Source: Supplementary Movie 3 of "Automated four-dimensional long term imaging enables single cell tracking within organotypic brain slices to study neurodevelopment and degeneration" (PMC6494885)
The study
The authors build an automated spinning-disc confocal microscope and a 3D-printed culture insert, so that the same cells in living brain slices can be found and imaged again over days to weeks. They apply it to mouse and human tissue and to a Huntington's disease model.

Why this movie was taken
It belongs to the long-term follow-up of single neurons in mouse hippocampal slices (pups about 7-10 days old), with no disease protein added. A gene gun delivered EGFP plasmid to scattered cells, mostly neurons; unlabelled cells are not seen. EGFP (shown in grey) fills cell bodies and processes; the authors take abrupt loss of its signal as cell death. One panel, probably a maximum projection of a confocal z-stack. A printed clock reads 506 hours at the end, probably counted from transfection; the first frame has no clock. The frame interval is not stated, and no scale bar is visible in the frames checked.

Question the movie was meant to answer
How do the shape, position and fluorescence of individual labelled neurons, and their arrangement relative to each other, compare over about three weeks in a slice?

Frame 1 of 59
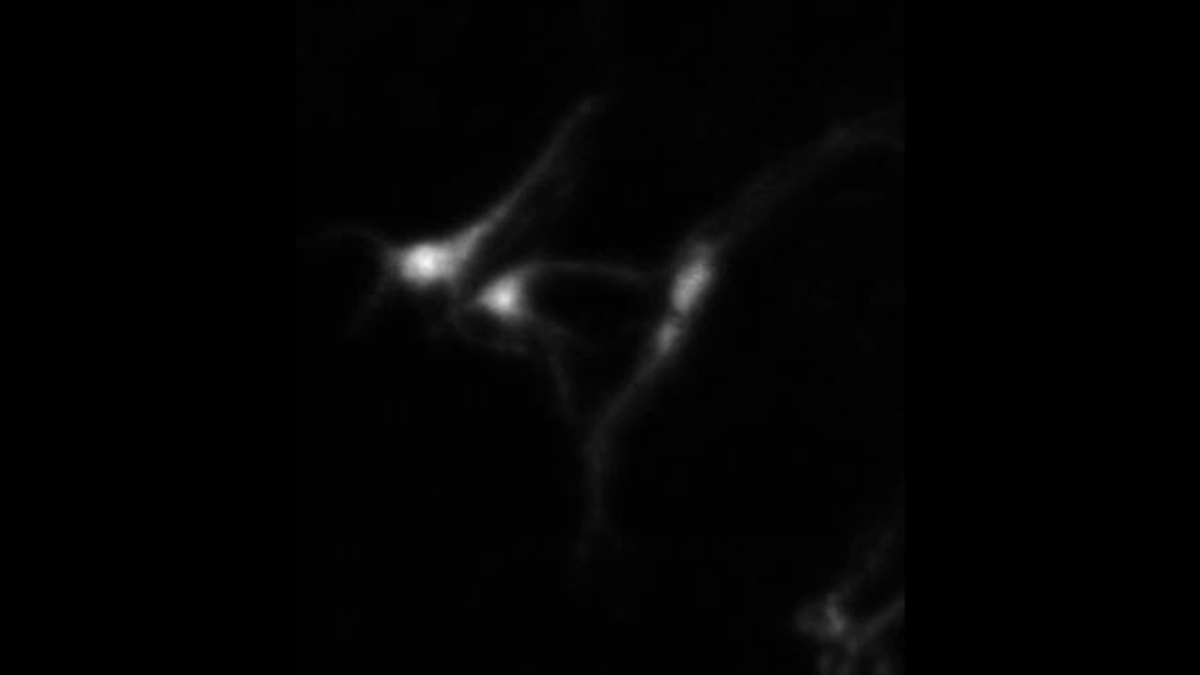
These are living neurons in a cultured mouse hippocampal slice, where the gene gun has delivered EGFP plasmid to only a few cells, so each labelled cell stands out against an unseen mass of unlabelled neurons and glia. Each neuron makes its own EGFP, which diffuses through the cytoplasm into the dendrites. Its brightness therefore reflects expression, cell volume and membrane integrity: a dying cell that ruptures would lose the protein abruptly, whereas slower dimming could also mean falling expression or a shift in depth. The experiment asks whether these same cells keep their form and places over about three weeks.

At the start, at least three neurons are expressing EGFP and look intact, with filled somata and continuous processes. One sends out a thick, tapering process, probably an apical dendrite, with finer ones from the opposite side, which suggests a pyramidal cell. Its close neighbour has a compact, angular soma and a slender process arching toward a third, elongated cell, though a projection cannot show contact. That third cell extends processes from both poles, and a dim constriction splits its bright body, so it may be two abutting somata or one soma with a swollen dendrite. Fainter, tangled processes mark another labelled cell or cells farther away. I see no beading or fragmentation suggesting degeneration.

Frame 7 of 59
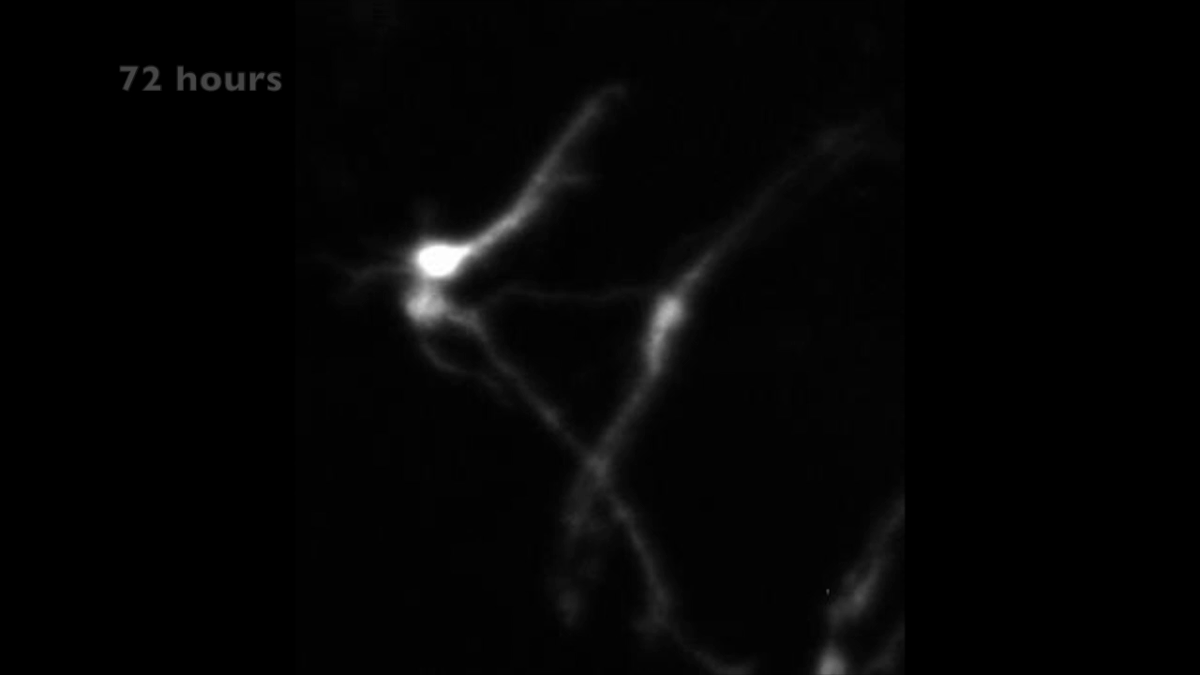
The neurons survive the first two days of follow-up, from 24 to 72 hours, and keep loading with EGFP. The pyramidal-like cell's soma brightens most, while the elongated cell does not brighten to match, so a global gain change alone is unlikely; continued expression from its plasmid probably explains it. Its thick dendrite now shows a short side branch. A long process also runs well past the crossing point, which could be outgrowth or EGFP making an existing neurite visible.

The compact neighbour's soma barely moves at first, then comes to lie directly beside the pyramidal-like cell by 72 hours. A short stalk leads from it to near its old position, where the arching and descending processes diverge, so this is probably the same cell with its soma displaced. Active translocation, slice flattening or a depth shift seen in projection could each explain this. The constriction in the elongated cell is gone, which favours one soma over two abutting ones. No labelled cell has abruptly lost signal.

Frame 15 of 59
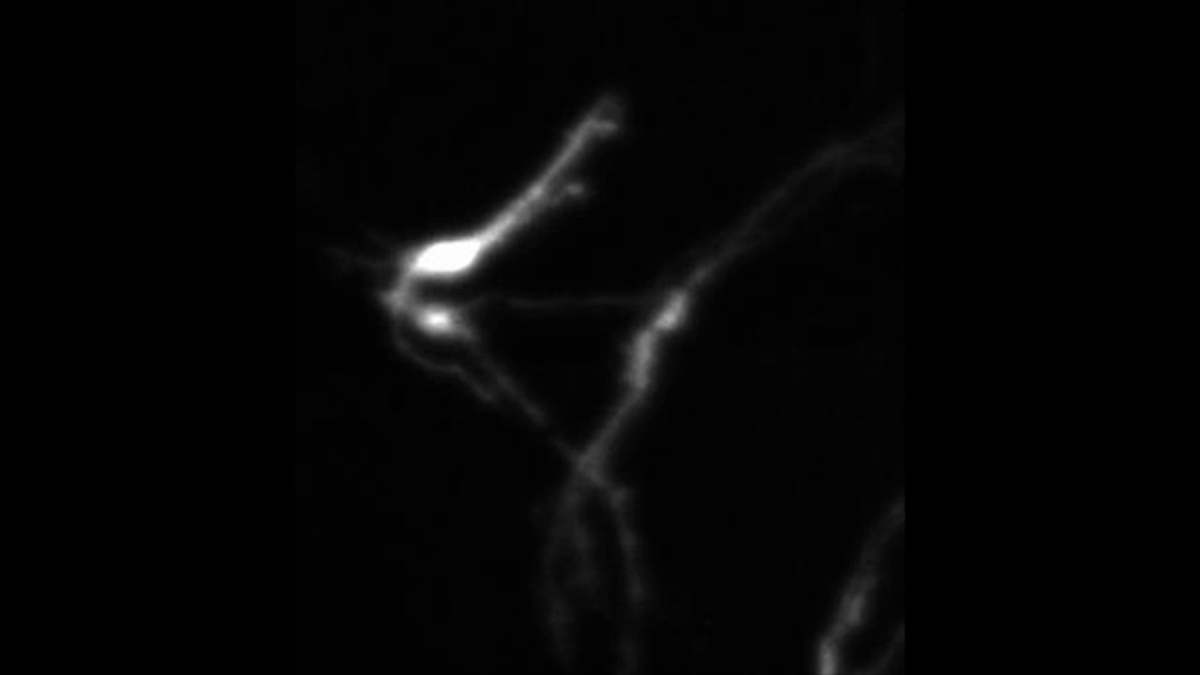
The labelled neurons stay alive through at least 168 hours, retaining EGFP while their somata and neurites are remodelled or displaced. The pyramidal-like cell's soma lengthens along its thick dendrite by about 168 hours. The dendrite's tip becomes hooked or forked, and its side branch fades, then reappears with a bulbous end, so a depth change is more likely than retraction and regrowth.

The compact neighbour stretches along its stalk, then its bright soma draws a little way back toward the fork of its processes. It recovers only about a fifth to a third of the distance it had moved, so it keeps most of its new place beside the pyramidal-like cell. A lasting displacement with a small rebound could come from soma translocation or from local tissue deformation. Its descending process thins and dims, perhaps from shrinkage or lost volume, without clear fragmentation.

A curved process now appears continuous with the pyramidal-like cell's base, so it may be a basal dendrite or axon that overlapped the neighbour earlier. The elongated cell's body again shows two offset parts, so my earlier preference for one soma was premature.

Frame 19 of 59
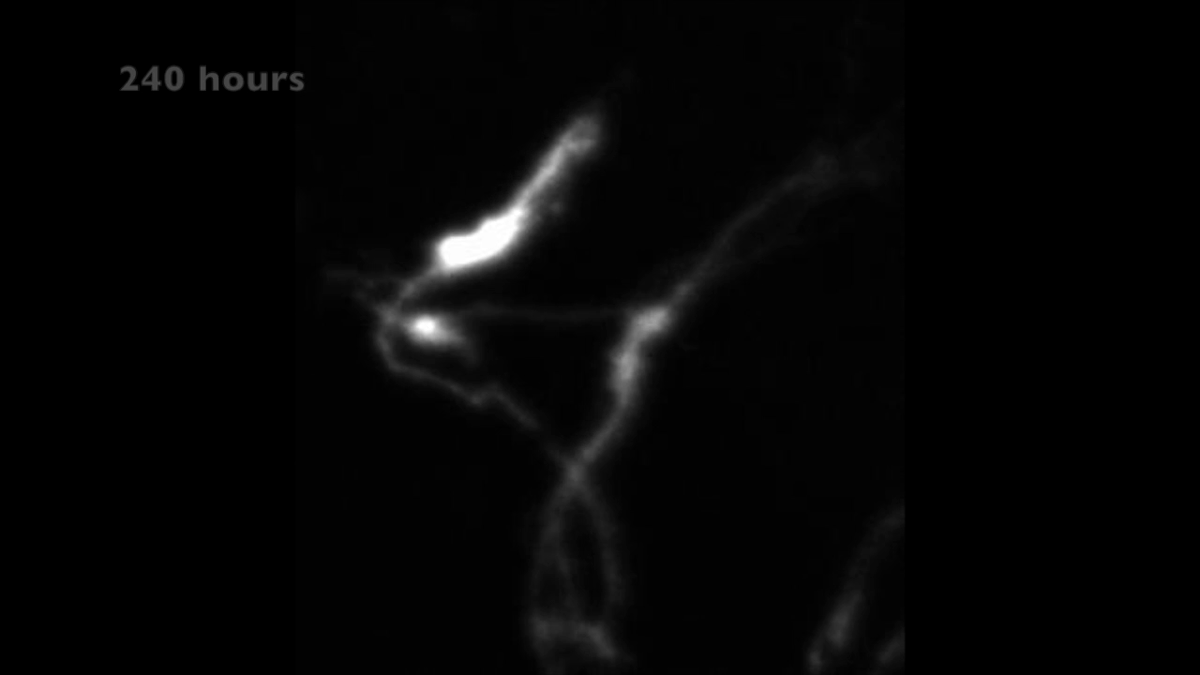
The labelled neurons remain alive to 240 hours, but the pyramidal-like cell's soma has shifted along its thick dendrite. Its trailing end has pulled away from the basal fork, leaving a thin process behind, while the dendrite between soma and hooked tip has shortened. The tip, crossing, compact neighbour and elongated cell drift together the opposite way, so whole-slice drift cannot explain this; allowing for that drift, the soma has moved by about half its own length. Probably it is translocating within its own process, as differentiated granule cells do in kainate-treated hippocampal slices (PMC4963407), though brightening of the dendrite, local tissue distortion or tilt could contribute. Most of the shift comes early, and the cell stays bright and unfragmented. Its side branch shrinks to a faint spot.

The compact neighbour keeps a bright soma but loses its visible straight descending process, leaving a short tapering stub; retraction, thinning or a depth change are all possible. The curved basal process can now be followed through a kink toward the crossing, supporting its assignment to the pyramidal-like cell. It may have grown, or simply become distinguishable from the neighbour's neurite.

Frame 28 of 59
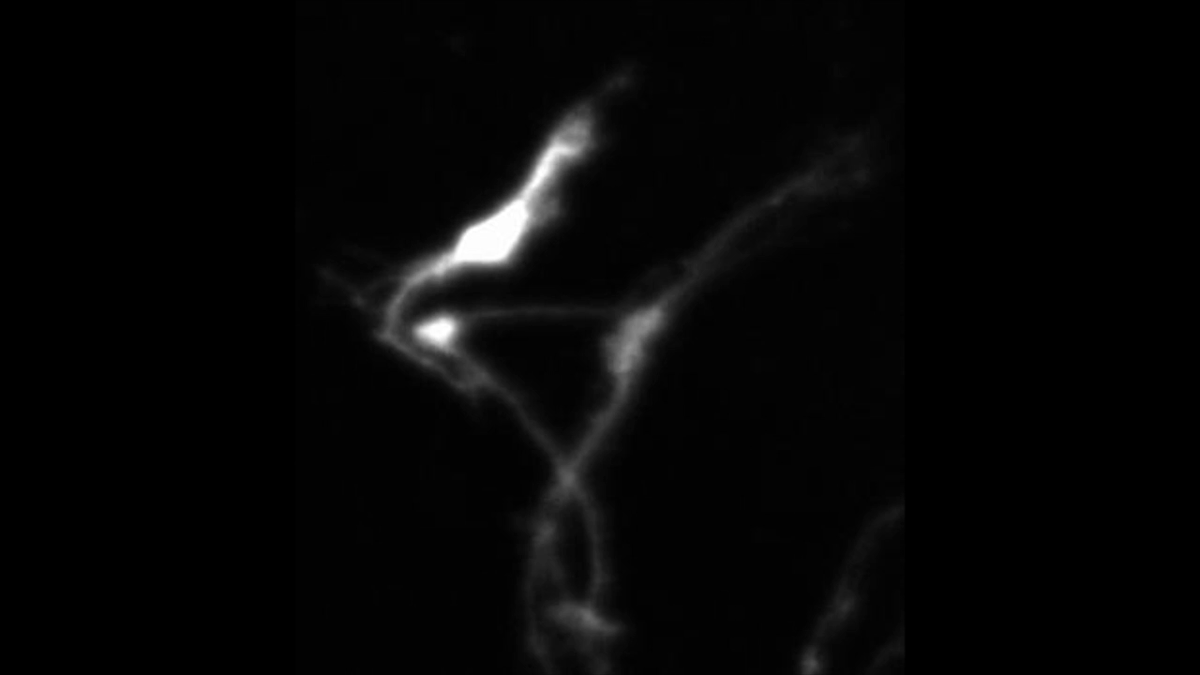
The labelled neurons are still alive after the 240-hour mark (no clock is printed here), and the pyramidal-like cell's soma is compacting rather than travelling farther. Its blunt trailing end draws into a taper while its apical end hardly moves, leaving a shorter, angular soma and a thicker basal process. Cytoplasm may be redistributing into that process, though tilt could alter the outline. Most of this appears in one abrupt step, so its true speed is unknown. A faint dendritic extension now shows beyond the hooked tip, through growth or better detection.

The compact neighbour again has a descending process continuous to the crossing, which makes complete retraction earlier unlikely; thinning or a depth change fits better. The curved basal process now seems to end in a frayed tip beside it, so I probably misassigned the stretch from the kink to the crossing, which may belong to the neighbour. The elongated cell's two parts merge into one broad body, again favouring a single soma, but not settling it.

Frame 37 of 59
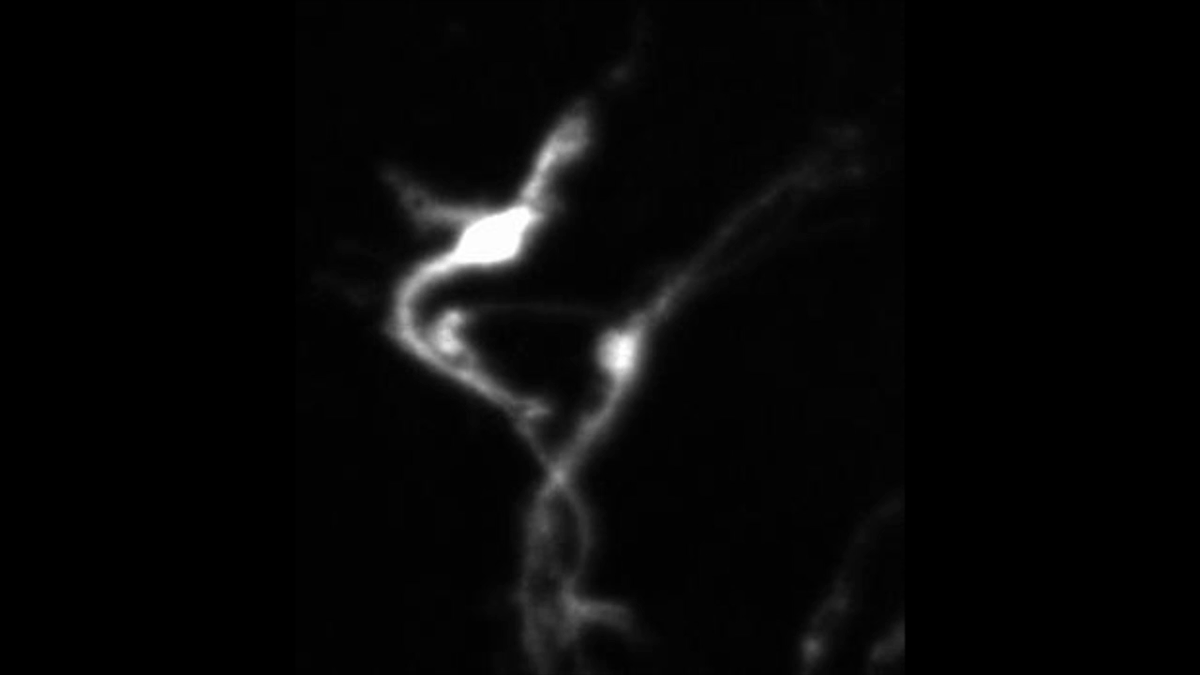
The labelled neurons are alive past the 432-hour mark but diverge: the pyramidal-like cell extends neurites while its compact neighbour weakens. The pyramidal-like cell's basal process thickens, and its frayed tip, which at first barely moves, then advances mainly in one step to about halfway from its starting point to the crossing and ends in a small fork. This is probably outgrowth, perhaps led by a growth cone, alongside or over the neighbour's process. Late in the interval a new branch appears from the opposite side of its soma; growth, fresh EGFP filling or tilt into view could each explain such an abrupt arrival. Its apical dendrite meanwhile thins near the soma.

The neighbour's soma dims into a curved, uneven remnant and its arching process fades while nearby cells brighten, so global signal loss is unlikely. Shrinkage, falling expression, a depth change or early degeneration are possible, but abrupt loss has not occurred. The elongated cell rounds into one compact, brighter soma, further favouring a single cell body.

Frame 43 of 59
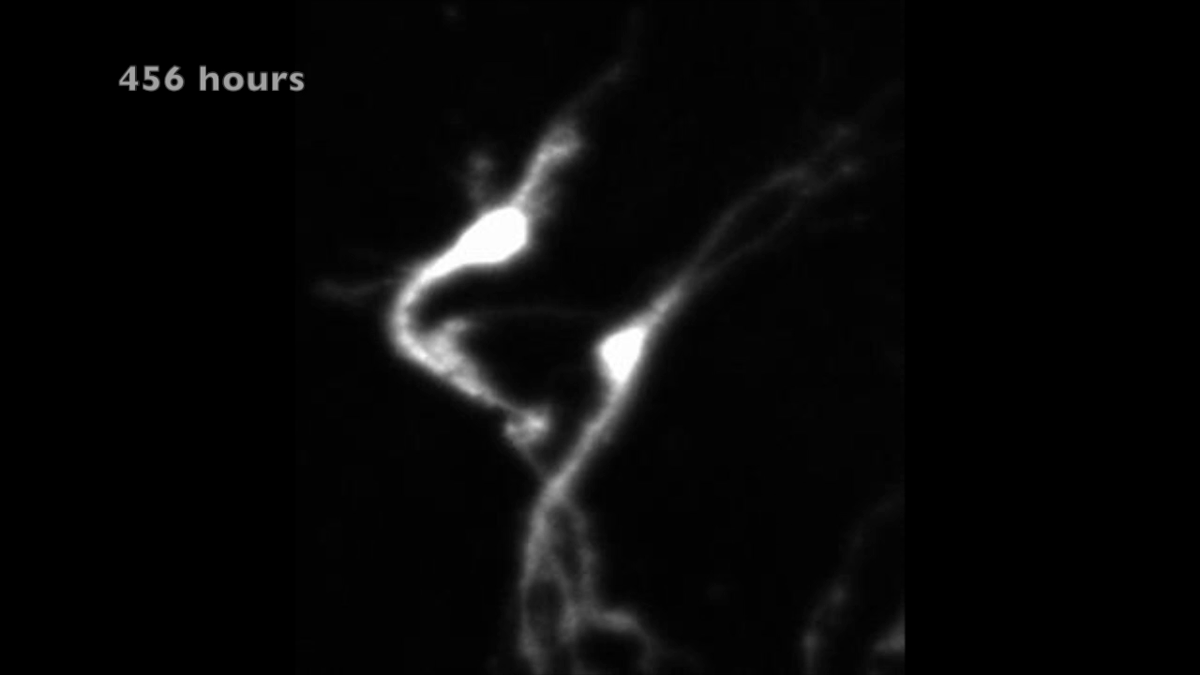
The labelled neurons remain alive at about 456 hours, and their remodelling is reversible rather than steadily outward. The pyramidal-like cell's new branch shrinks in two steps, first to a stub and then to a faint, detached-looking tuft, so it was a transient protrusion or one tilted in and out of view rather than a lasting dendrite. Its soma goes from squat to teardrop-shaped, tapering into the basal process, perhaps as cytoplasm shifts that way. The forked basal tip barely advances and swells into a rounded, looped end, which would fit a pausing growth cone, since these often enlarge elsewhere, although a retraction bulb is possible.

The compact neighbour no longer shows a distinct soma: its remnant flattens against the basal process, but its faint arching process persists, so its death is unproven. The elongated cell's soma becomes larger, angular and brighter, and its distal branches separate clearly. More EGFP or cell volume could explain this, but better focus probably contributes.

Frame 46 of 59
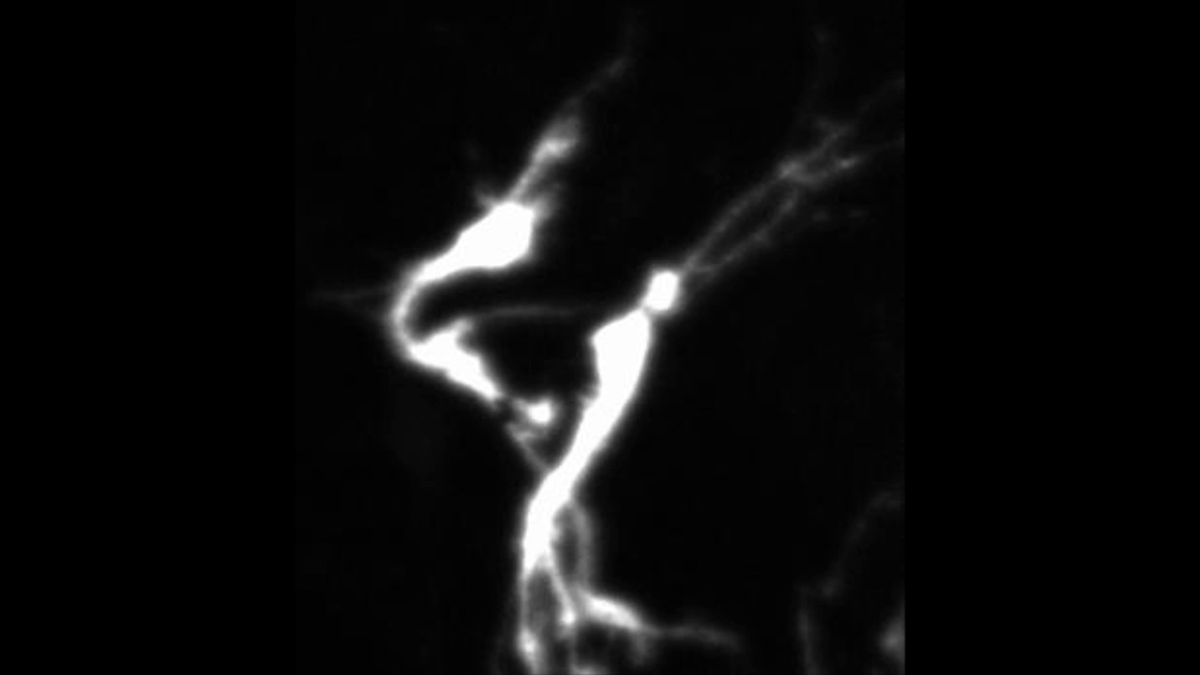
The labelled neurons survive past the 456-hour mark, but two of them abruptly fill with EGFP in one step. The elongated cell's signal spreads from its soma down the descending process to beyond the crossing, making a thick column, while a round swelling appears beyond a constriction on the other side, where the dendrite had been only slightly thickened. More expression or cell volume, or better focus, could explain the filling; the swelling may be a dendritic bead, an early stress sign in other neurons, or the earlier second body returning, so my single-soma preference is again unsettled. The pyramidal-like cell's curved basal process and distant neurites do not brighten to match, so gain alone is unlikely.

The compact neighbour recovers a bright, sharp-edged body and a clearer arching process, which weakens my degeneration reading and favours a depth or focus change. Beside it, the looped tip condenses into a bulb past a dim gap, perhaps a retraction bulb, and its assignment to the pyramidal-like cell is now less certain. That cell's transient tuft is almost gone. Below the basal fork a very faint, broad body emerges, probably another labelled cell lying deeper or just starting to show its EGFP.

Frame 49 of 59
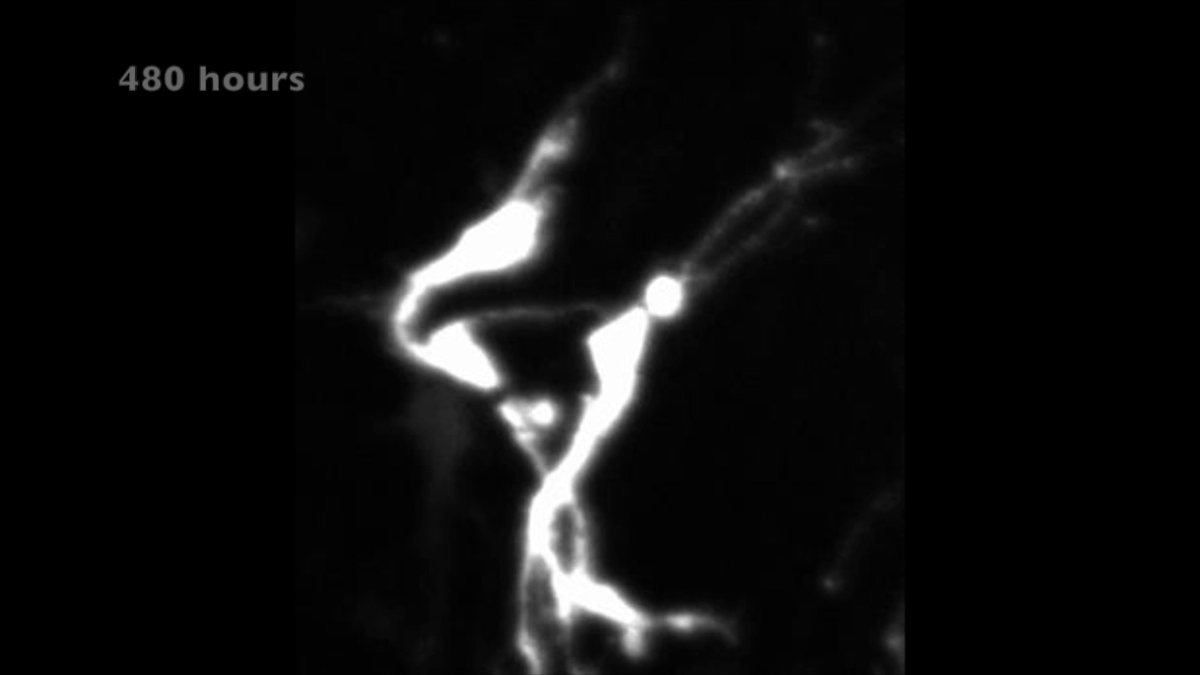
The labelled neurons are still alive at 480 hours, but the elongated cell now shows more convincing signs of local stress. The swelling beyond its constriction becomes a larger, nearly perfect sphere in one step, nearly a fifth wider, while the branches just beyond it turn patchier and dim only slightly. Rounding like this would fit a dendritic bleb, formed when the cytoskeleton fails locally and water enters; such beading can be transient, long-lasting or a precursor of neuronal injury (PMC12502544). A second, rounded cell body remains possible. Its descending column slims slightly between soma and crossing, but the cell as a whole holds at least as much EGFP signal, because the branches below the crossing separate clearly and the side branch brightens and gains a bead.

The compact neighbour recovers further into a full, smooth wedge, which argues against its having been degenerating. A dark gap still separates it from the bulb and a brightened fragment beside it, which may be a broken neurite or one dipping out of view. The pyramidal-like cell keeps a bright, slightly longer soma and loses its tuft. The faint body below the basal fork becomes plainer and shows a descending process. Farther away, a faint neurite loses a segment, through retraction, fragmentation or depth change.

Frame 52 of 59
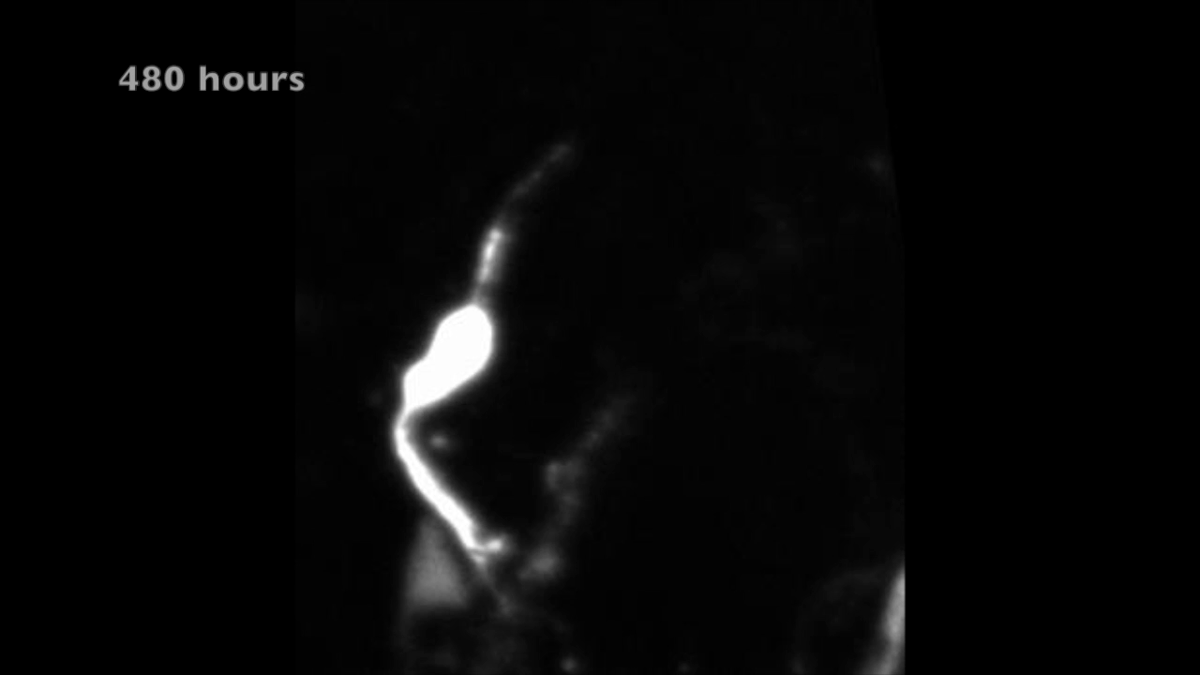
The elongated cell has probably died: in one abrupt step it loses nearly all its EGFP, along with the sphere and distal branches. The whole field also shifts by about a sixth of its height and turns slightly, so the slice was probably repositioned or disturbed. The cell's expected place beside the pyramidal-like cell is still in view, though, and holds only a faint, lumpy trail along the former course of its soma and descending column, resembling fragmenting neurites with residual protein. The pyramidal-like cell stays bright, so lower gain does not explain this; tilt or a depth change could contribute. Membrane rupture would release EGFP this quickly, and the sphere now looks like a sign of terminal swelling, though a second cell is not excluded.

The compact neighbour also loses its wedge-shaped soma and arching process, leaving a small spot, so degeneration is likely here too; it has faded and recovered before, however.

The pyramidal-like cell survives with a rounded soma and a continuous basal process ending in a small fork, which supports assigning the earlier bulb-bearing tip to it. The previously dim wedge-shaped body beside it brightens, perhaps another cell entering better focus, and a bright neuron comes into view at the field edge, as the displacement would predict.

